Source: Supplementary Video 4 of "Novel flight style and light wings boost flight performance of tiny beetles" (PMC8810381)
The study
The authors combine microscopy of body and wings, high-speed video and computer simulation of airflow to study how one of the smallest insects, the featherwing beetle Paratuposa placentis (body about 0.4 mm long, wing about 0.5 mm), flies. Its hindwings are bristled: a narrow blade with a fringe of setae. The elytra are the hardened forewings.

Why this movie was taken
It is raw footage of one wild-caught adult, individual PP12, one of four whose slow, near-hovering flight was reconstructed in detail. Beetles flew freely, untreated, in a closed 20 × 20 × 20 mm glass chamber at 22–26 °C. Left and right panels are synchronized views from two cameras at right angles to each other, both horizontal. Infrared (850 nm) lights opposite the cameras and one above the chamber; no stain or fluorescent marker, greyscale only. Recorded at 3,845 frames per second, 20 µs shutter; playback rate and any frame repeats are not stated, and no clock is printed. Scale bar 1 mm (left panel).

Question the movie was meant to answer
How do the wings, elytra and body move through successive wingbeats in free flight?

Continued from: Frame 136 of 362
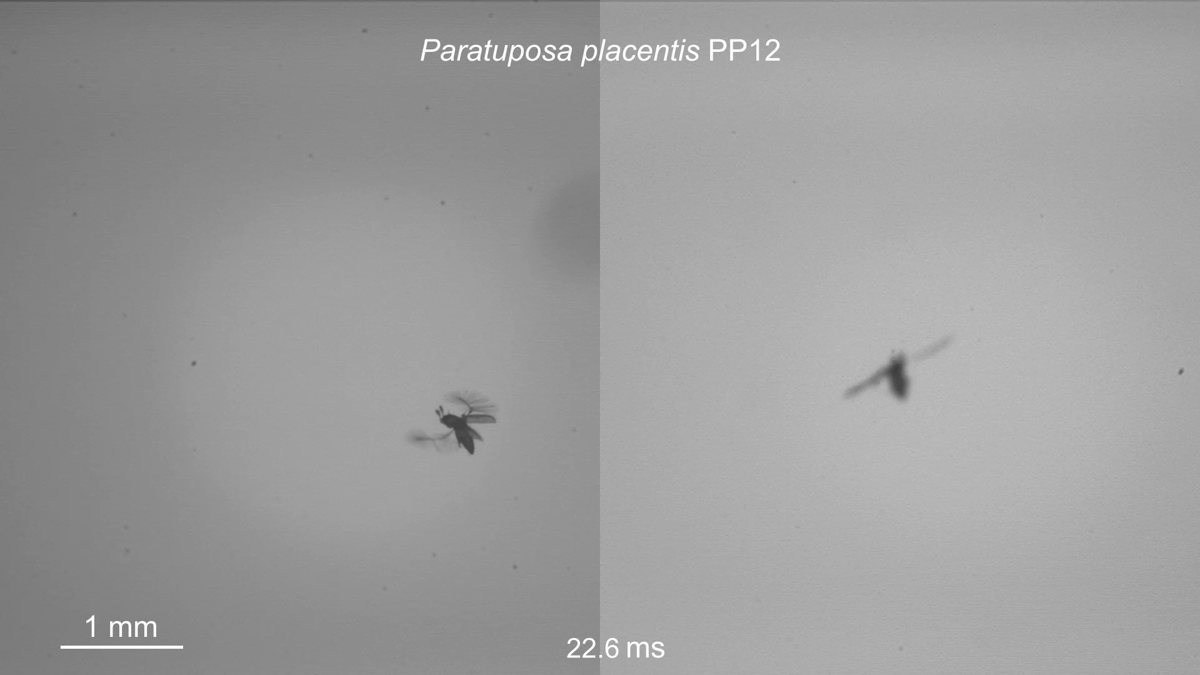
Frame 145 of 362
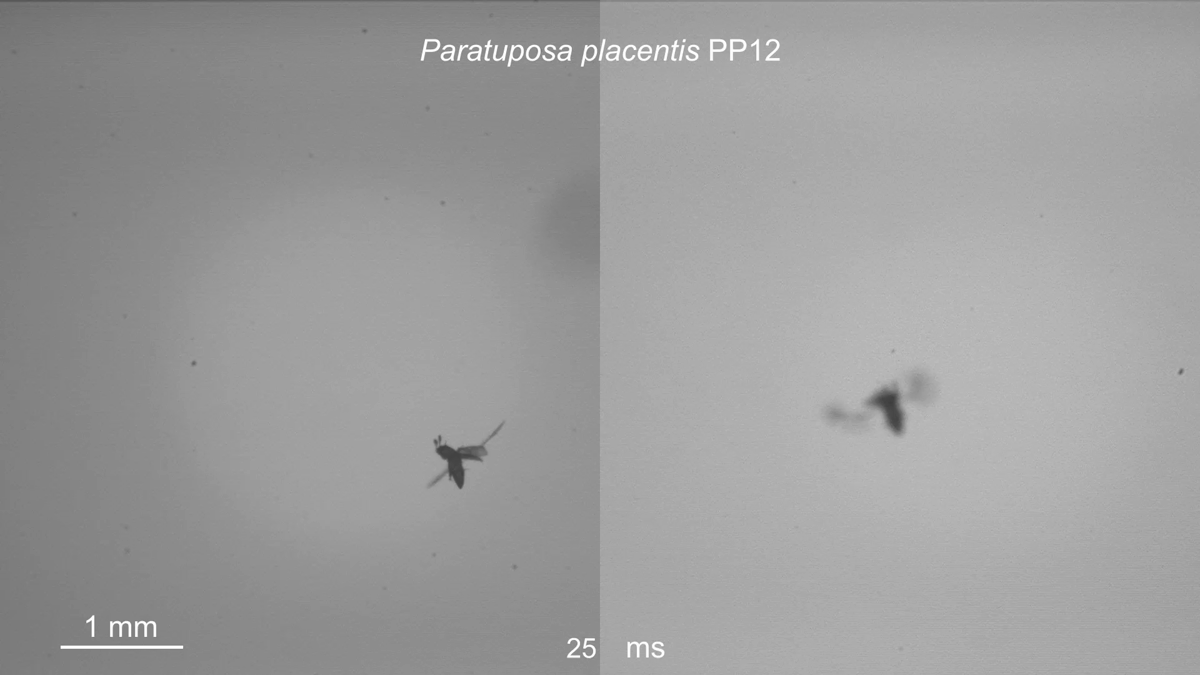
The beetle completes the downstroke, lifts both hindwings in front of its head, then starts the next power half-stroke toward its back. From 22.6 to 23.4 ms the wings swing down. By 23.9 ms they stand as broad fans at head level and above. Seen face-on, at least one blade is roughly vertical, so it probably rises edge-first with little drag. By 25.0 ms both wings have spread rapidly and appear as slanted streaks in one view but broad in the other, consistent with blades turned broadside for high drag. Each beat may therefore contain two powered sweeps separated by upward, low-drag recoveries at both reversals. The wings again stay apart ventrally.

The elytra lie close to the abdomen while the wings lift, then reopen to roughly 90° as the wings accelerate backward, repeating their opposite-phase motion. Ventral reversal recurs after about 5.5 ms, fitting the beat period. Averaged over a beat, sinking is about 11 cm/s in both views, down from 13, so braking continues, though less sharply than in the first full beat.

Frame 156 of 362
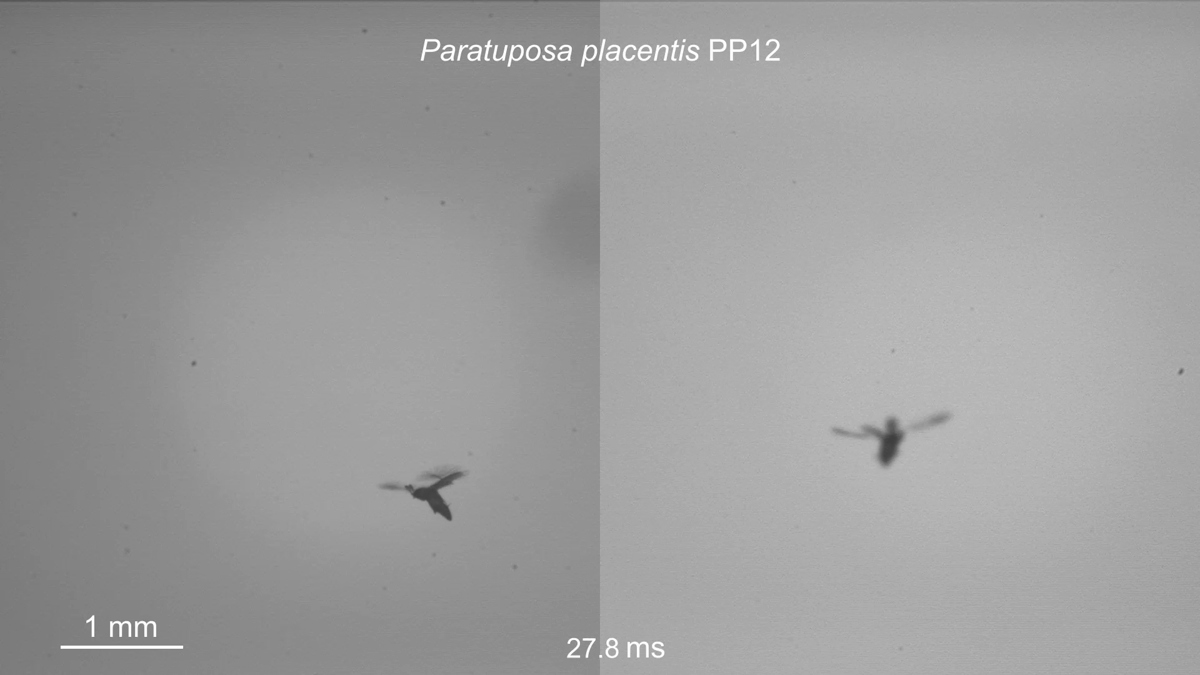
The beetle completes another backward power sweep, clears its dorsal reversal and is well into the next downstroke. Both wings reach the dorsal side by 25.5 ms and rise together until about 26.5 ms. The setal fan is broad in one view but narrow in the other by the later part of this rise, as expected if the blades slip upward edge-first and lose little of the sweep's weight support. Their tips begin parting at 26.8 ms and the wings are nearly level by 27.8 ms, again a slow gathering followed by rapid opening. Separation recurs after 5.2–5.7 ms, about 175–190 beats per second; contact remains unresolved.

The elytra, now in focus, stand roughly 130° from the abdomen until 27.3 ms, then close to about 70° in half a millisecond. This makes hinge movement clearer, though a wing partly overlaps them at the end. The abdomen swings backward, pitching the body nose-down, while the perpendicular view shows a sideways change in tilt.

Sinking slows to about 9–11 cm/s, strengthening the case for net braking, and the beetle drifts headward.

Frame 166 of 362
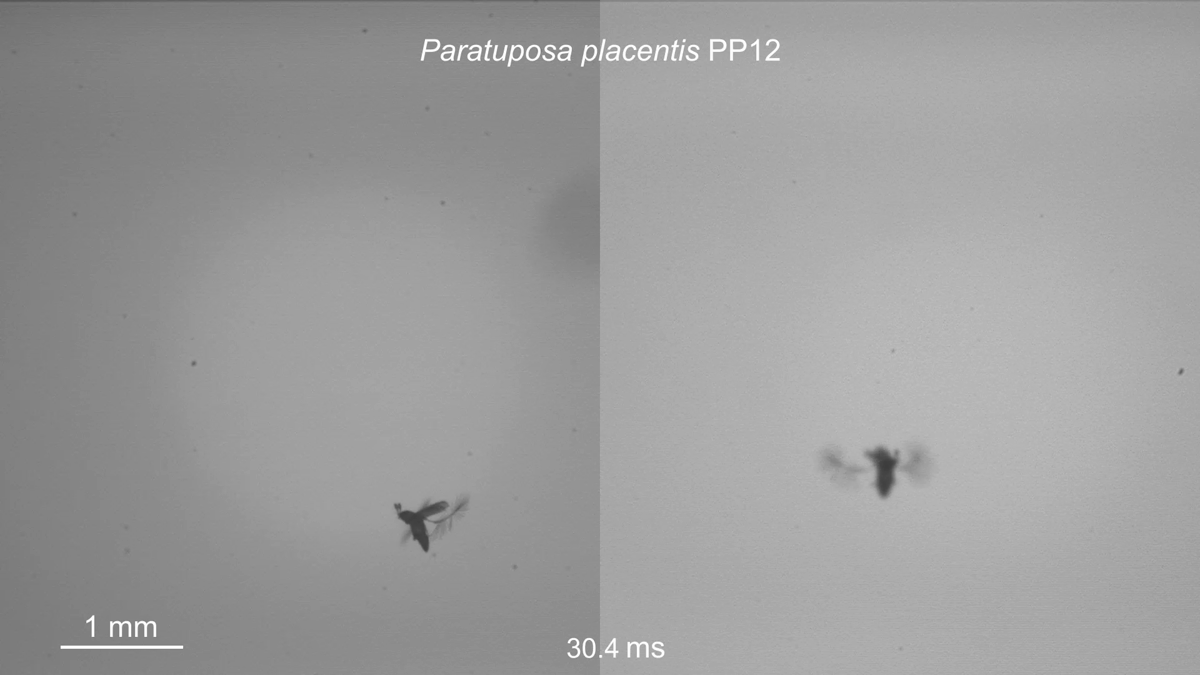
The beetle completes its downstroke, lifts its wings in front of the head through ventral reversal and begins another backward power sweep. Both wings drop past level by 28.3 ms, then slow and rise as broad fans from about 28.6 to 29.9 ms. They spread rapidly to the flanks by 30.4 ms, with wide fans in the near-frontal view, as expected if the blades push backward broadside. Ventral reversal recurs after roughly 5.5 ms. One wing is hidden against the body at 29.1 ms, so their closest approach there is unresolved.

The elytra close to about 35° from the abdomen by 28.3–28.6 ms, then reopen to about 100°, again opposing the wings. The body pitches slightly further nose-down before swinging nose-up until the abdomen is almost vertical. This delay probably reflects inertia: wing torque must first stop the body's existing rotation.

Beat-averaged sinking eases to about 9 cm/s, losing 1–2 cm/s per beat, so average upward force is still probably about 1.3 body weights.

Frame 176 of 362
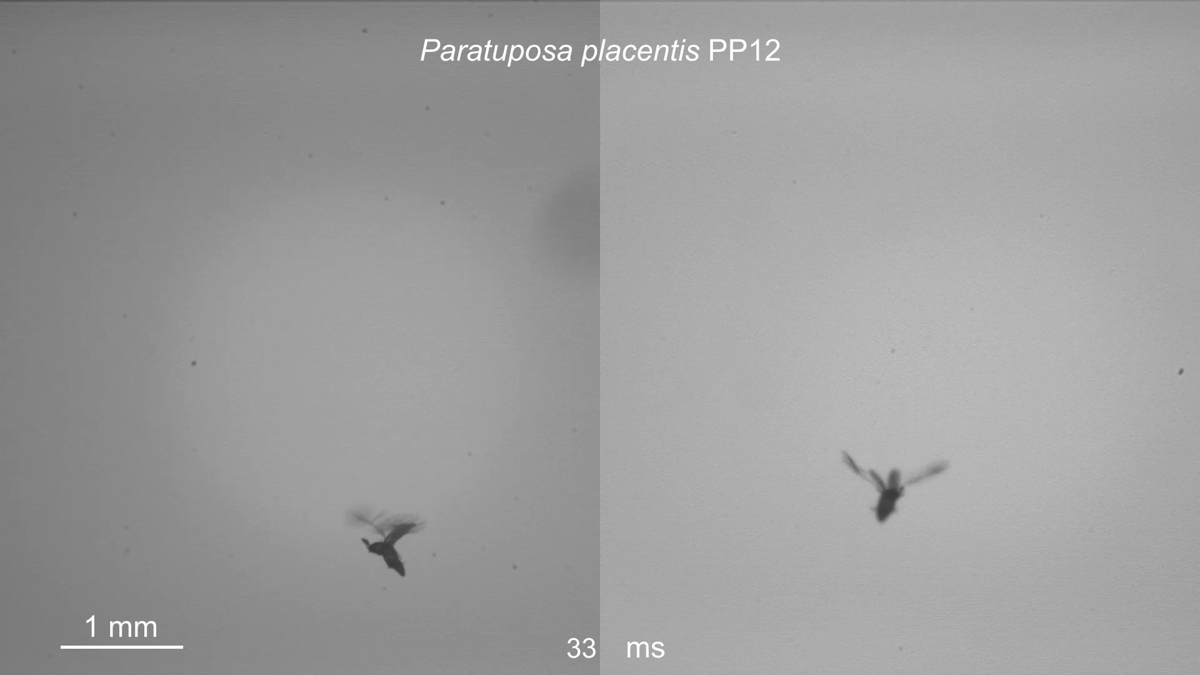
The beetle ends its backward power sweep, lifts both hindwings through dorsal reversal and begins another downstroke. By 30.9 ms the wings are gathered behind the body. They rise together until about 32 ms, with setal fans broad from the side but mostly hidden from the front, as expected of blades slipping upward edge-first. In minute insects, drawing the two wings close together during this rise can also reduce the drag on each (PMC9239992). Tips part by 32.2 ms, forming a narrow V that opens widely by 33.0 ms. This peeling resembles a fling. Contact remains unresolved; separation recurs after about 5.4 ms (roughly 185 beats per second).

The elytra reach about 130° from the abdomen by 31.2 ms, hold there, then begin closing as the wings separate, again in opposition. The abdomen swings back (nose-down) by 31.7 ms and then nearly holds its tilt.

Sinking eases to about 8 cm/s, so upward force still slightly exceeds weight. Headward travel is similarly fast, probably sustained by the rearward sweeps. The gathered wings are now almost behind the body in the frontal view, so the beetle has kept turning toward that camera.

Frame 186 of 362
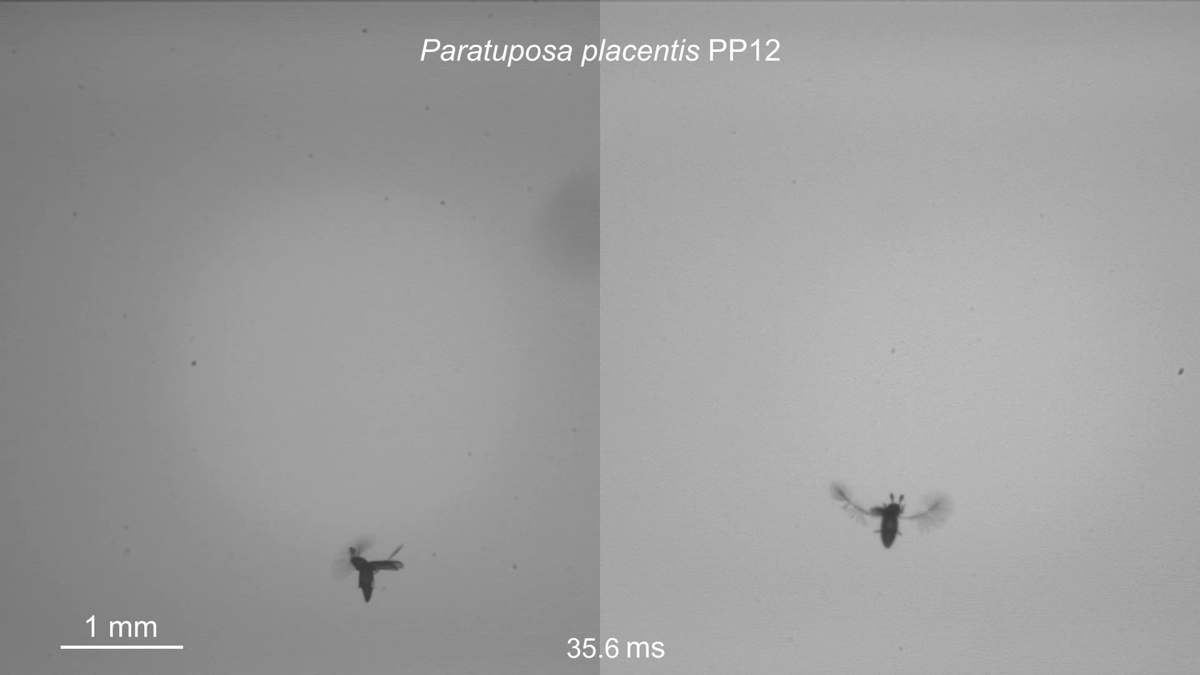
The beetle completes another downstroke, lifts its wings in front of the head and launches the next backward power sweep. Within 0.8 ms the wings snap from a raised V to well below the shoulders as narrow streaks, blades broadside to their motion. By 34.3 ms they have turned over into fans; they then rise past the head by 34.9 ms, pause, and spread to the flanks by 35.6 ms. There both fringes face front and the shafts curve, probably bending under load. One wing overlaps the body at 34.3 ms, so closest ventral approach is unresolved. Wing spreading recurs after 5.2 ms (about 190 beats per second).

The elytra close to about 35° from the abdomen while the wings are forward, then reopen to about 90°, keeping their opposition. The abdomen swings nose-up to nearly vertical, and the sideways lean disappears, so roll is also changing.

Sinking slows to roughly 6–8 cm/s, so net braking continues. Headward travel averages about 8 cm/s over the beat.

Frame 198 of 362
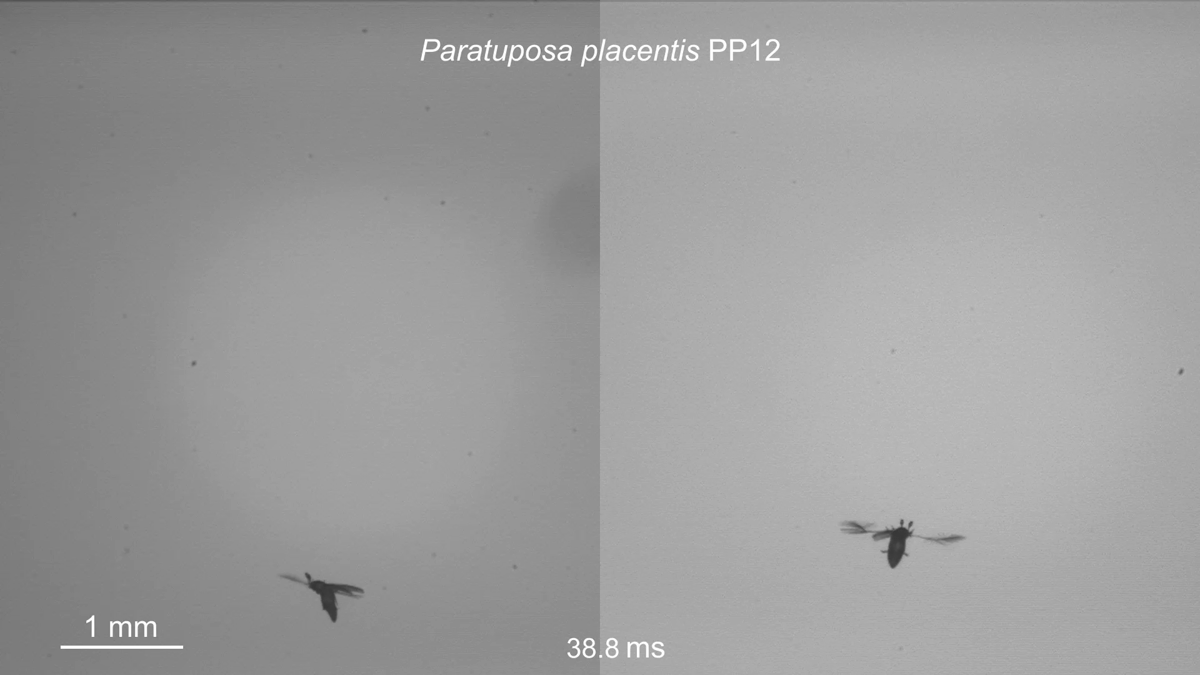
The beetle ends its rearward sweep, carries its hindwings through dorsal reversal and drives most of the next downstroke. At 36.2 ms one wing is already screened by the body while the other still shows at its flank, so the two sides may be slightly out of step or the body turned a little. Both are gathered and rising by 36.7 ms, broad with separate setae from the side but narrow from the front, again fitting an edge-first recovery. Tips part by 37.7 ms, 5.4 ms after the last separation (about 185 beats per second), and by 38.8 ms the wings are level streaks, probably broadside to the air. Contact remains unresolved.

The elytra open to about 120° from the abdomen by 37.2 ms, then close to 55–60° as the wings descend, quickest at the end. The abdomen swings back (nose-down) by about 25°, then partly recovers, and a slight sideways lean returns.

Sinking is about 5–6 cm/s, having lost about 2.5 cm/s in a beat, so average upward force is about one and a half body weights. Headward travel reaches 8–9 cm/s, its fastest so far, turning the descent into a forward path under power.

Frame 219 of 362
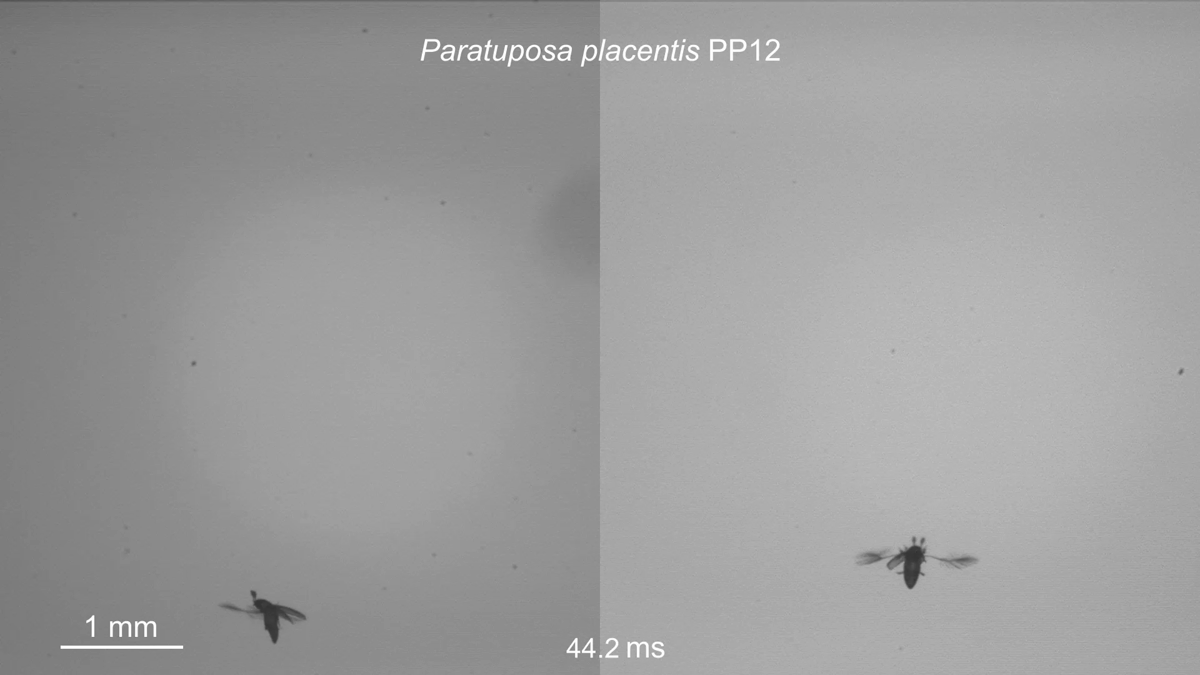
The beetle completes one full wingbeat and returns almost to its starting pose, so within-beat rocking largely cancels when the body's net motion is measured. Level spread recurs after 5.4 ms (about 185 beats per second). Over that beat it sinks only about 3 cm/s while travelling headward at 8–9 cm/s. Compared with about 9 cm/s of sinking some two beats earlier, this again implies an average upward force near one and a half body weights.

The wings pass ventral reversal by 39.5 ms and stand at 40.6 ms as a V above the head, fans from the side but streaks from the front, fitting edge-first rise. The rearward sweep is over by 41.6 ms; the wings then rise behind the body, and their tips have parted by 43.2 ms.

The elytra close to about 30° from the abdomen at 39.5 ms, reopen to about 120° by 42.4 ms, then fold to about 60–70°. Body pitch ends within a few degrees of its start, as expected if these opposed swings help cancel wing torque over each beat. Other work on featherwing beetles likewise describes the elytra as inertial brakes against body oscillation (PMC9975656).

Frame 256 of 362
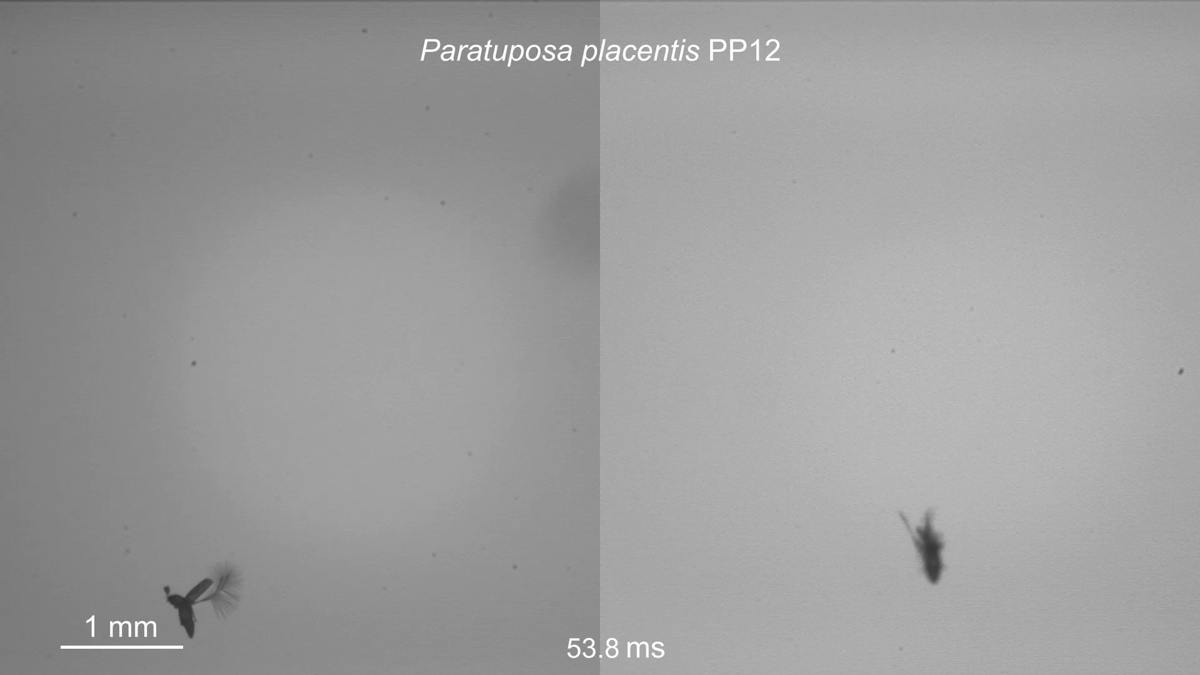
The beetle stops sinking and begins a slight climb, through nearly two more wingbeats. Its beat-averaged vertical speed passes through zero near 48 ms and reaches 1–2 cm/s upward between successive dorsal reversals, while it travels headward at about 7–8 cm/s. Going from 3 cm/s of sinking to this climb again implies average upward force near one and a half body weights, so the wings have kept producing a surplus.

The hindwings repeat their cycle: raised before the head at 45.8 and 50.7 ms, low on the dorsal side at 47.3 and 52.3 ms, then parting above the back at 48.9 and 53.8 ms. The roughly 5 ms spacing fits the established beat. At 50.7 ms they stand close together but clearly apart, so ventral clapping remains unsupported.

The elytra lie near the abdomen at both ventral reversals and open to about 120° dorsally, keeping their opposition. Late in the interval the body leans sideways, but its slight sideways drift goes the opposite way to the leaning head and fades from about 2 to 1 cm/s; the uneven wing outlines at 53.8 ms may reflect this roll rather than unequal strokes.

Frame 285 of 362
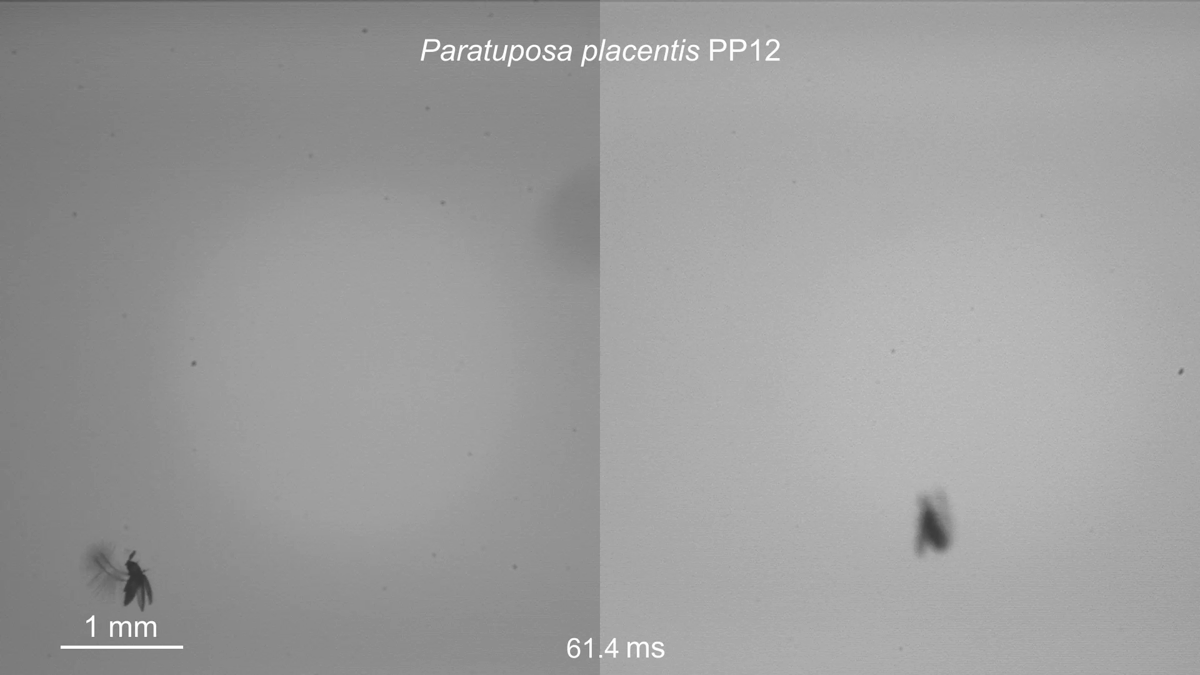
The beetle turns its slight climb into a clearer one over about one and a half wingbeats. Compared one beat apart, its body rises at roughly 3 cm/s in both views. Gaining 1–2 cm/s per beat requires an average upward force near 1.3 body weights, a smaller surplus than the one and a half that halted the descent. Headward travel slows to about 5–6 cm/s, so the beetle is nearer hovering; its abdomen now hangs almost vertically at dorsal reversal, and this steeper posture may tilt the wing sweeps so that they give less thrust.

The hindwings finish a downstroke low beside the head at 55.1 ms, lift as a V, sweep to the dorsal side by 57.7 ms and gather at 58.8 ms. By 60.1 ms they are spreading again, visibly curved, which probably reflects bending under air load, and at 61.4 ms they are back at head level in ventral reversal. They remain apart there.

The elytra nearly close at both ventral reversals and open to about 115–120° dorsally, still opposing the wings. Sideways drift fades to nothing near 58 ms while the body still leans, as expected if the tilted total force opposes the earlier drift.

